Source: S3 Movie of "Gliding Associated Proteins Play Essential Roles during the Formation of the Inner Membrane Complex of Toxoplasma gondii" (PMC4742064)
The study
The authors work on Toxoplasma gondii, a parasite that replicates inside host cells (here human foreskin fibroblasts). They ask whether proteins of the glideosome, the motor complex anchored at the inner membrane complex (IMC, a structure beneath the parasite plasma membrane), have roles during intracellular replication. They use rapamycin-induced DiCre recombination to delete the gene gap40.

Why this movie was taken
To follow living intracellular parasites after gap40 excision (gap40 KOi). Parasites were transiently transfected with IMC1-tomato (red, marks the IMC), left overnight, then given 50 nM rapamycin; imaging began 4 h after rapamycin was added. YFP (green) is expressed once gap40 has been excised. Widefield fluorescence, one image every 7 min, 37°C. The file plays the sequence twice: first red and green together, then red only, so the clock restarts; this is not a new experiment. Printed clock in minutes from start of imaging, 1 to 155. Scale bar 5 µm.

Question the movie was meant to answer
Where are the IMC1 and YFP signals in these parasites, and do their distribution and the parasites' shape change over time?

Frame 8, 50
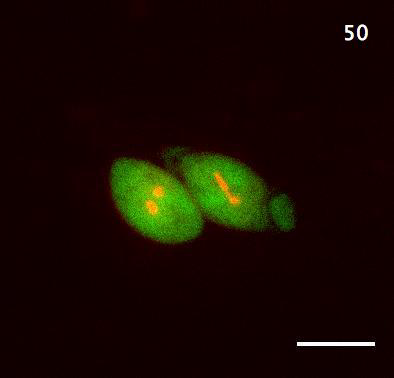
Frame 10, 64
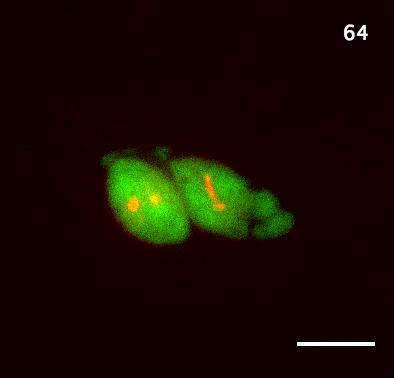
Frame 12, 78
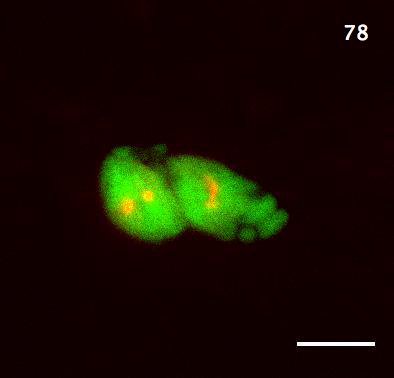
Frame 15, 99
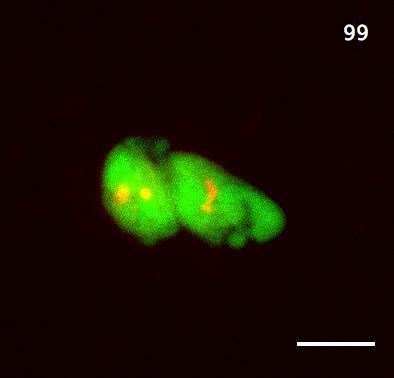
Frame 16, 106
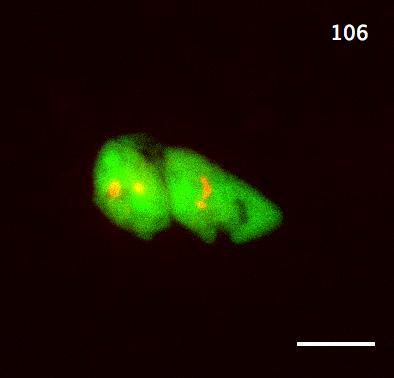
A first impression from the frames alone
Mother IMC1 outline stays broadly oval while the YFP-filled cell outline deforms beyond it. YFP-filled lobes extend past the cell ends and flank, yet the faint IMC1 haze largely keeps an oval outline and falls off where the bulges begin. Cytoplasm appears to have moved outside the alveolin-lined cortex, which implies the plasma membrane can lift off a mother IMC that has not itself collapsed. This is inference, because no membrane marker is present and most haze is out of focus. It suggests GAP40 loss may weaken the attachment between membrane and IMC, or the sealing of the IMC, as well as daughter assembly.

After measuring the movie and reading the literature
Parasite contents spill past the inner shell
In one filmed pair of parasites lacking the gap40 gene, green cell contents push out in lobes with almost none of the red inner-shell marker, strongly in one parasite and slightly in the other, which is what the authors made the movie to show.

Three limits come first. No plasma membrane marker was used, I could not trace a membrane around the lobes in the transmission movie, and the one independent mutant movie, S1, gave no clear repeat.

Toxoplasma wears a shell, the inner membrane complex (IMC), just under its plasma membrane. The first reader saw green (YFP) cell contents bulging past the red IMC1 outline and suggested that the plasma membrane lifts off a mother shell that is still standing.

The observation holds in 2 of 2 parasites of one vacuole, but is large in only one. Red-only frames were matched to their merge frames. In the second parasite YFP and IMC1 coincide up to frame 6; the YFP area outside IMC1 then reaches 15% at frame 8 and 36% at frame 18, or 11% and 27% with a lower red threshold. The edges part from 0.06 um to 2-2.8 um. The two named lobes read 25-30 in red, close to their surroundings, while body pixels of equal green read 37-45. A small lobe between the cells does read red, so it is not counted as lacking IMC1. In the first parasite at most 7% lies outside. Both bodies brighten equally, so display gain does not explain the difference.

'Stays oval' fits the first parasite. The second parasite's IMC1 outline shortens from 6.9 to 6.0 um, widens, and grows a tongue towards the bulge.

The best reading is that cytoplasm leaves the IMC-lined space into a pocket under detached plasma membrane. Lobes poor in IMC1 are seen. Continuity with the cytoplasm is only partly supported: lobes brighten with the body, but the neck stays dim and variable until about frame 20, so separate bodies remain possible. The cause, lost attachment or lost sealing, is untested, as is light damage. S4 is the same vacuole, and the control S2 has no YFP.

The paper already says this. It reports YFP outside the IMC but inside the plasma membrane 'in several cases', infers partial dissociation, names S3 and S4, and shows this vacuole in Fig 7a. Its EM text finds no obvious plasma membrane-IMC association at 36 h, and S4 Fig shows fixed vacuoles with YFP regions lacking IMC1. The nearest other paper I opened, PMC4231161, describes GAP45 holding the two membranes together. What is left as new is only the measurement: how much area, how soon, and that one of the two shells distorts as the contents escape.

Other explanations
Lobes are separate bodies, residual body or YFP from a damaged parasite held in the vacuole (15%): for, partly detached look at frames 7-10 and neck ratios down to 0.53 at frame 16; against, lobes brighten with the body and the neck reaches 0.87-0.94 by frames 20-22.
IMC1 present but undetected in the lobes (10%): for, a 2-5 count red excess, a red-positive small lobe between the cells, and transiently expressed IMC1-tomato; against, body pixels of equal YFP read 37-45 and the two named lobes 25-30.
Display or YFP brightening alone (3%): against, both bodies brighten equally (104 to 189 and 109 to 191, frames 5 to 22) but only one gains much area outside IMC1, and a threshold scaled to each body still shows 34% against 13% growth.
Focus change or channel shift (2%): edges agree within 0.06 um at frame 5.
Phototoxic blebbing as the cause is a separate question and is not excluded.

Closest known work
PMC4742064 (opened, source): same vacuole, observation and interpretation; only the measurements and the 7-min clock offset are additional. 
PMC4231161 (passages opened): GAP45 keeps plasma membrane and IMC together at a set distance and GAP80 can substitute; different protein, no live cytoplasmic lobes in the passages read. 
PMC6344517 (passages opened): GAPM1a loss makes parasites shorter and rounder; like the second parasite's shortening, no lobes in the passages read. 
PMC8545131 (passages opened): IMC32 loss collapses the IMC; no lift-off in the passages read. 
PMC11421793 and PMC13175489 (passages opened): loss of IMC6 or IMC1 gives swollen parasites; no lift-off in the passages read. 
PMC4134349 (abstract opening only, a check, not opened): the mother plasma membrane stays intact during normal division.

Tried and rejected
Whole-vacuole red mask: halo hid the first parasite's mismatch, and averaging lobe red only where red was below threshold was circular; replaced by lobes defined from green with matched-green body pixels. Red-only watershed mis-split the cells from frame 10; those shapes were discarded. A per-cell version crashed at frame 12, rerun in a check. My earlier view that lobes became continuous by frames 13-16 came from looking at a check and failed the neck test. S1 before frame 29 cannot be used, as its YFP is near zero. No plasma membrane could be traced in S4.

